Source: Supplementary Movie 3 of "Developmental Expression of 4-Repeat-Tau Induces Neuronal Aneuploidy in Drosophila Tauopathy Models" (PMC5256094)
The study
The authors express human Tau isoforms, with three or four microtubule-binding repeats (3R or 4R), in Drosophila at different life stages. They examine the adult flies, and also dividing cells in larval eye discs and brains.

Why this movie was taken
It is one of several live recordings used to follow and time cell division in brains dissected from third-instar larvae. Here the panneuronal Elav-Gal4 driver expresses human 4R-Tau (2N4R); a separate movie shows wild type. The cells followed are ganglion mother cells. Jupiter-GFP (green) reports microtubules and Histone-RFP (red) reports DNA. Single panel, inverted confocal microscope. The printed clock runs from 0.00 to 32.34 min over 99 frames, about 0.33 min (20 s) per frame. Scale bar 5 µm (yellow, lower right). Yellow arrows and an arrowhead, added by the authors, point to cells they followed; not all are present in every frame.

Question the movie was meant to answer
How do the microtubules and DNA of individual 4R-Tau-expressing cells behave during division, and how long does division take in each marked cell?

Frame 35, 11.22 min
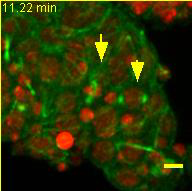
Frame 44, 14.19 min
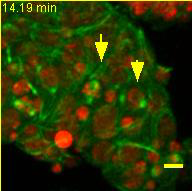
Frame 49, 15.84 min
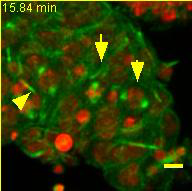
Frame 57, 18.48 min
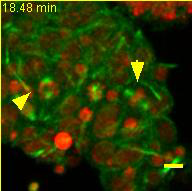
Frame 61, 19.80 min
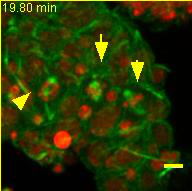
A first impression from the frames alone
Spindle shortens and then reopens to its original length before anaphase. Frames: the Jupiter-marked poles go from about 5.5 µm apart (10.89 min) to about 2.5 µm (17.8-19.1 min), while the chromosomes round into a rosette. The poles return to about 5.5 µm by 24.75 min and the chromatids part by 25.08 min. Established knowledge: pole spacing depends on a balance between outward sliding (kinesin-5) and inward pull, and excess human Tau can inhibit fly kinesin-5. Inference: the balance failed temporarily and then recovered, so Tau may weaken outward force without blocking it. A spindle that tipped and came back would look similar in one plane.

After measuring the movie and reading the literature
Tau cell's spindle shortens, recovers and divides
In a fly brain cell carrying extra human Tau, the two ends of the division spindle appear to draw together to about half their spacing and part again before the chromosomes separate, an event the authors already describe as spindle collapse.

What cannot be shown comes first. The movie is one plane with no depth information, so true pole distance is not measurable, and nothing in this paper manipulates kinesin-5. Real shortening and its cause are inferences.

What is seen is clear. In the first arrowed ganglion mother cell, carrying human 4R-Tau, the two Jupiter-GFP poles stand 5.3 µm apart at 10-11 min with the chromosomes in a bar. They come to 2.7 µm at 17.8-19.1 min while the bar becomes a rosette, then part, unevenly, to 5.4 µm at 24.75 min, and the chromatids separate in the next frame. There is no spliced frame or focus jump. The reader's observation is right.

Counts are small. Two of three marked cells in this movie shorten after alignment, and only one of those two reopens to its starting length before anaphase. One Tau cell with marked centrosomes shows repeated approach and separation. Neither of two control cells does so in metaphase. This is too few for a frequency.

Several measurements count against a simple reading. As the spindle shortens, its axis turns in the plane, and one pole brightens while the other dims, as tipping would give. The third cell, which the authors call normal, also dips to about 3 µm early in mitosis, with one pole seen over the centre of the chromosome ring. The chromosome plate narrows, but mostly before the dip, so this does not rule out tipping. In favour of real shortening, tipping alone would put the poles nearly 5 µm apart in depth, yet both remain visible; and the paired centrosomes in the other Tau movie also come close together. I put real shortening as the main cause at about 65% and tipping at about 30%.

The proposed mechanism, a weakened outward push that later recovers, is untested here. It agrees with earlier work in which excess Tau impairs the fly kinesin-5 Klp61F, and extra Klp61F rescues Tau-induced bristle loss in the eye. The authors propose altered microtubule flux. Stronger inward pull would look the same.

The event is the paper's own result. The abstract describes a cycle of collapse and recovery before anaphase, the legend of this movie names this very cell, and Fig. 5C shows the centrosomes doing it. Fig. 4 and Supplementary Fig. 3 show the fixed counterparts. All that is added here is a distance curve for one cell, so interest is low.

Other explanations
1. Tilt in depth and back is the main cause: about 30%.
For: see AGAINST above; rosette view; no z information.
Against: at a fixed 5.4 µm it needs about 60 degrees of tilt and 4.7 µm of depth between poles, yet the lower pole stays visible in frames 55-59 (contrast 10-13). My earlier argument that the plate narrows, unlike a rigid tilted disc, is weak: most narrowing came before the dip and persisted after it.
Needed test: z-stacks. Cannot be run here.
2. Ordinary early-mitosis pole movement: about 4%. Against: a bar-like plate with separated poles exists before the dip. For: the arrowhead cell's early dip.
3. Drift, splicing, focus jump or tracking error: about 1%; checks.

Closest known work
PMC5256094 (source, opened): same cell, same event, same claim. Left as new: only a pole-distance curve for one cell.
PMC4833329 (opened at passages): excess human Tau gives monopolar spindles in fly wing disc and larval neuroblasts by inhibiting Klp61F; extra Klp61F rescues Tau-induced bristle loss in the eye; z-series found no hidden second pole in wing disc. Differs: the passages read show fixed tissue, not live collapse and recovery.
PMC9393730 (abstract only, a check, not opened): Eg5 inhibition collapses metaphase spindles in RPE-1 cells.

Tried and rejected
A check distances discarded (wrong scale bars, wrong seeds); repeated in a check, checked by overlay in a check. S5/S6 absolute sizes not trusted (bar is 18 px there and control poles come out at 13-16 µm), so only ratios used. S6 track has some mispicks and a bystander centrosome; only swings confirmed by eye are used. Cell 1's second dip (frames 71-72) and the plate-narrowing argument against tilt were dropped. Cell 2's second pole is faint in frames 59-73, so its values are approximate.

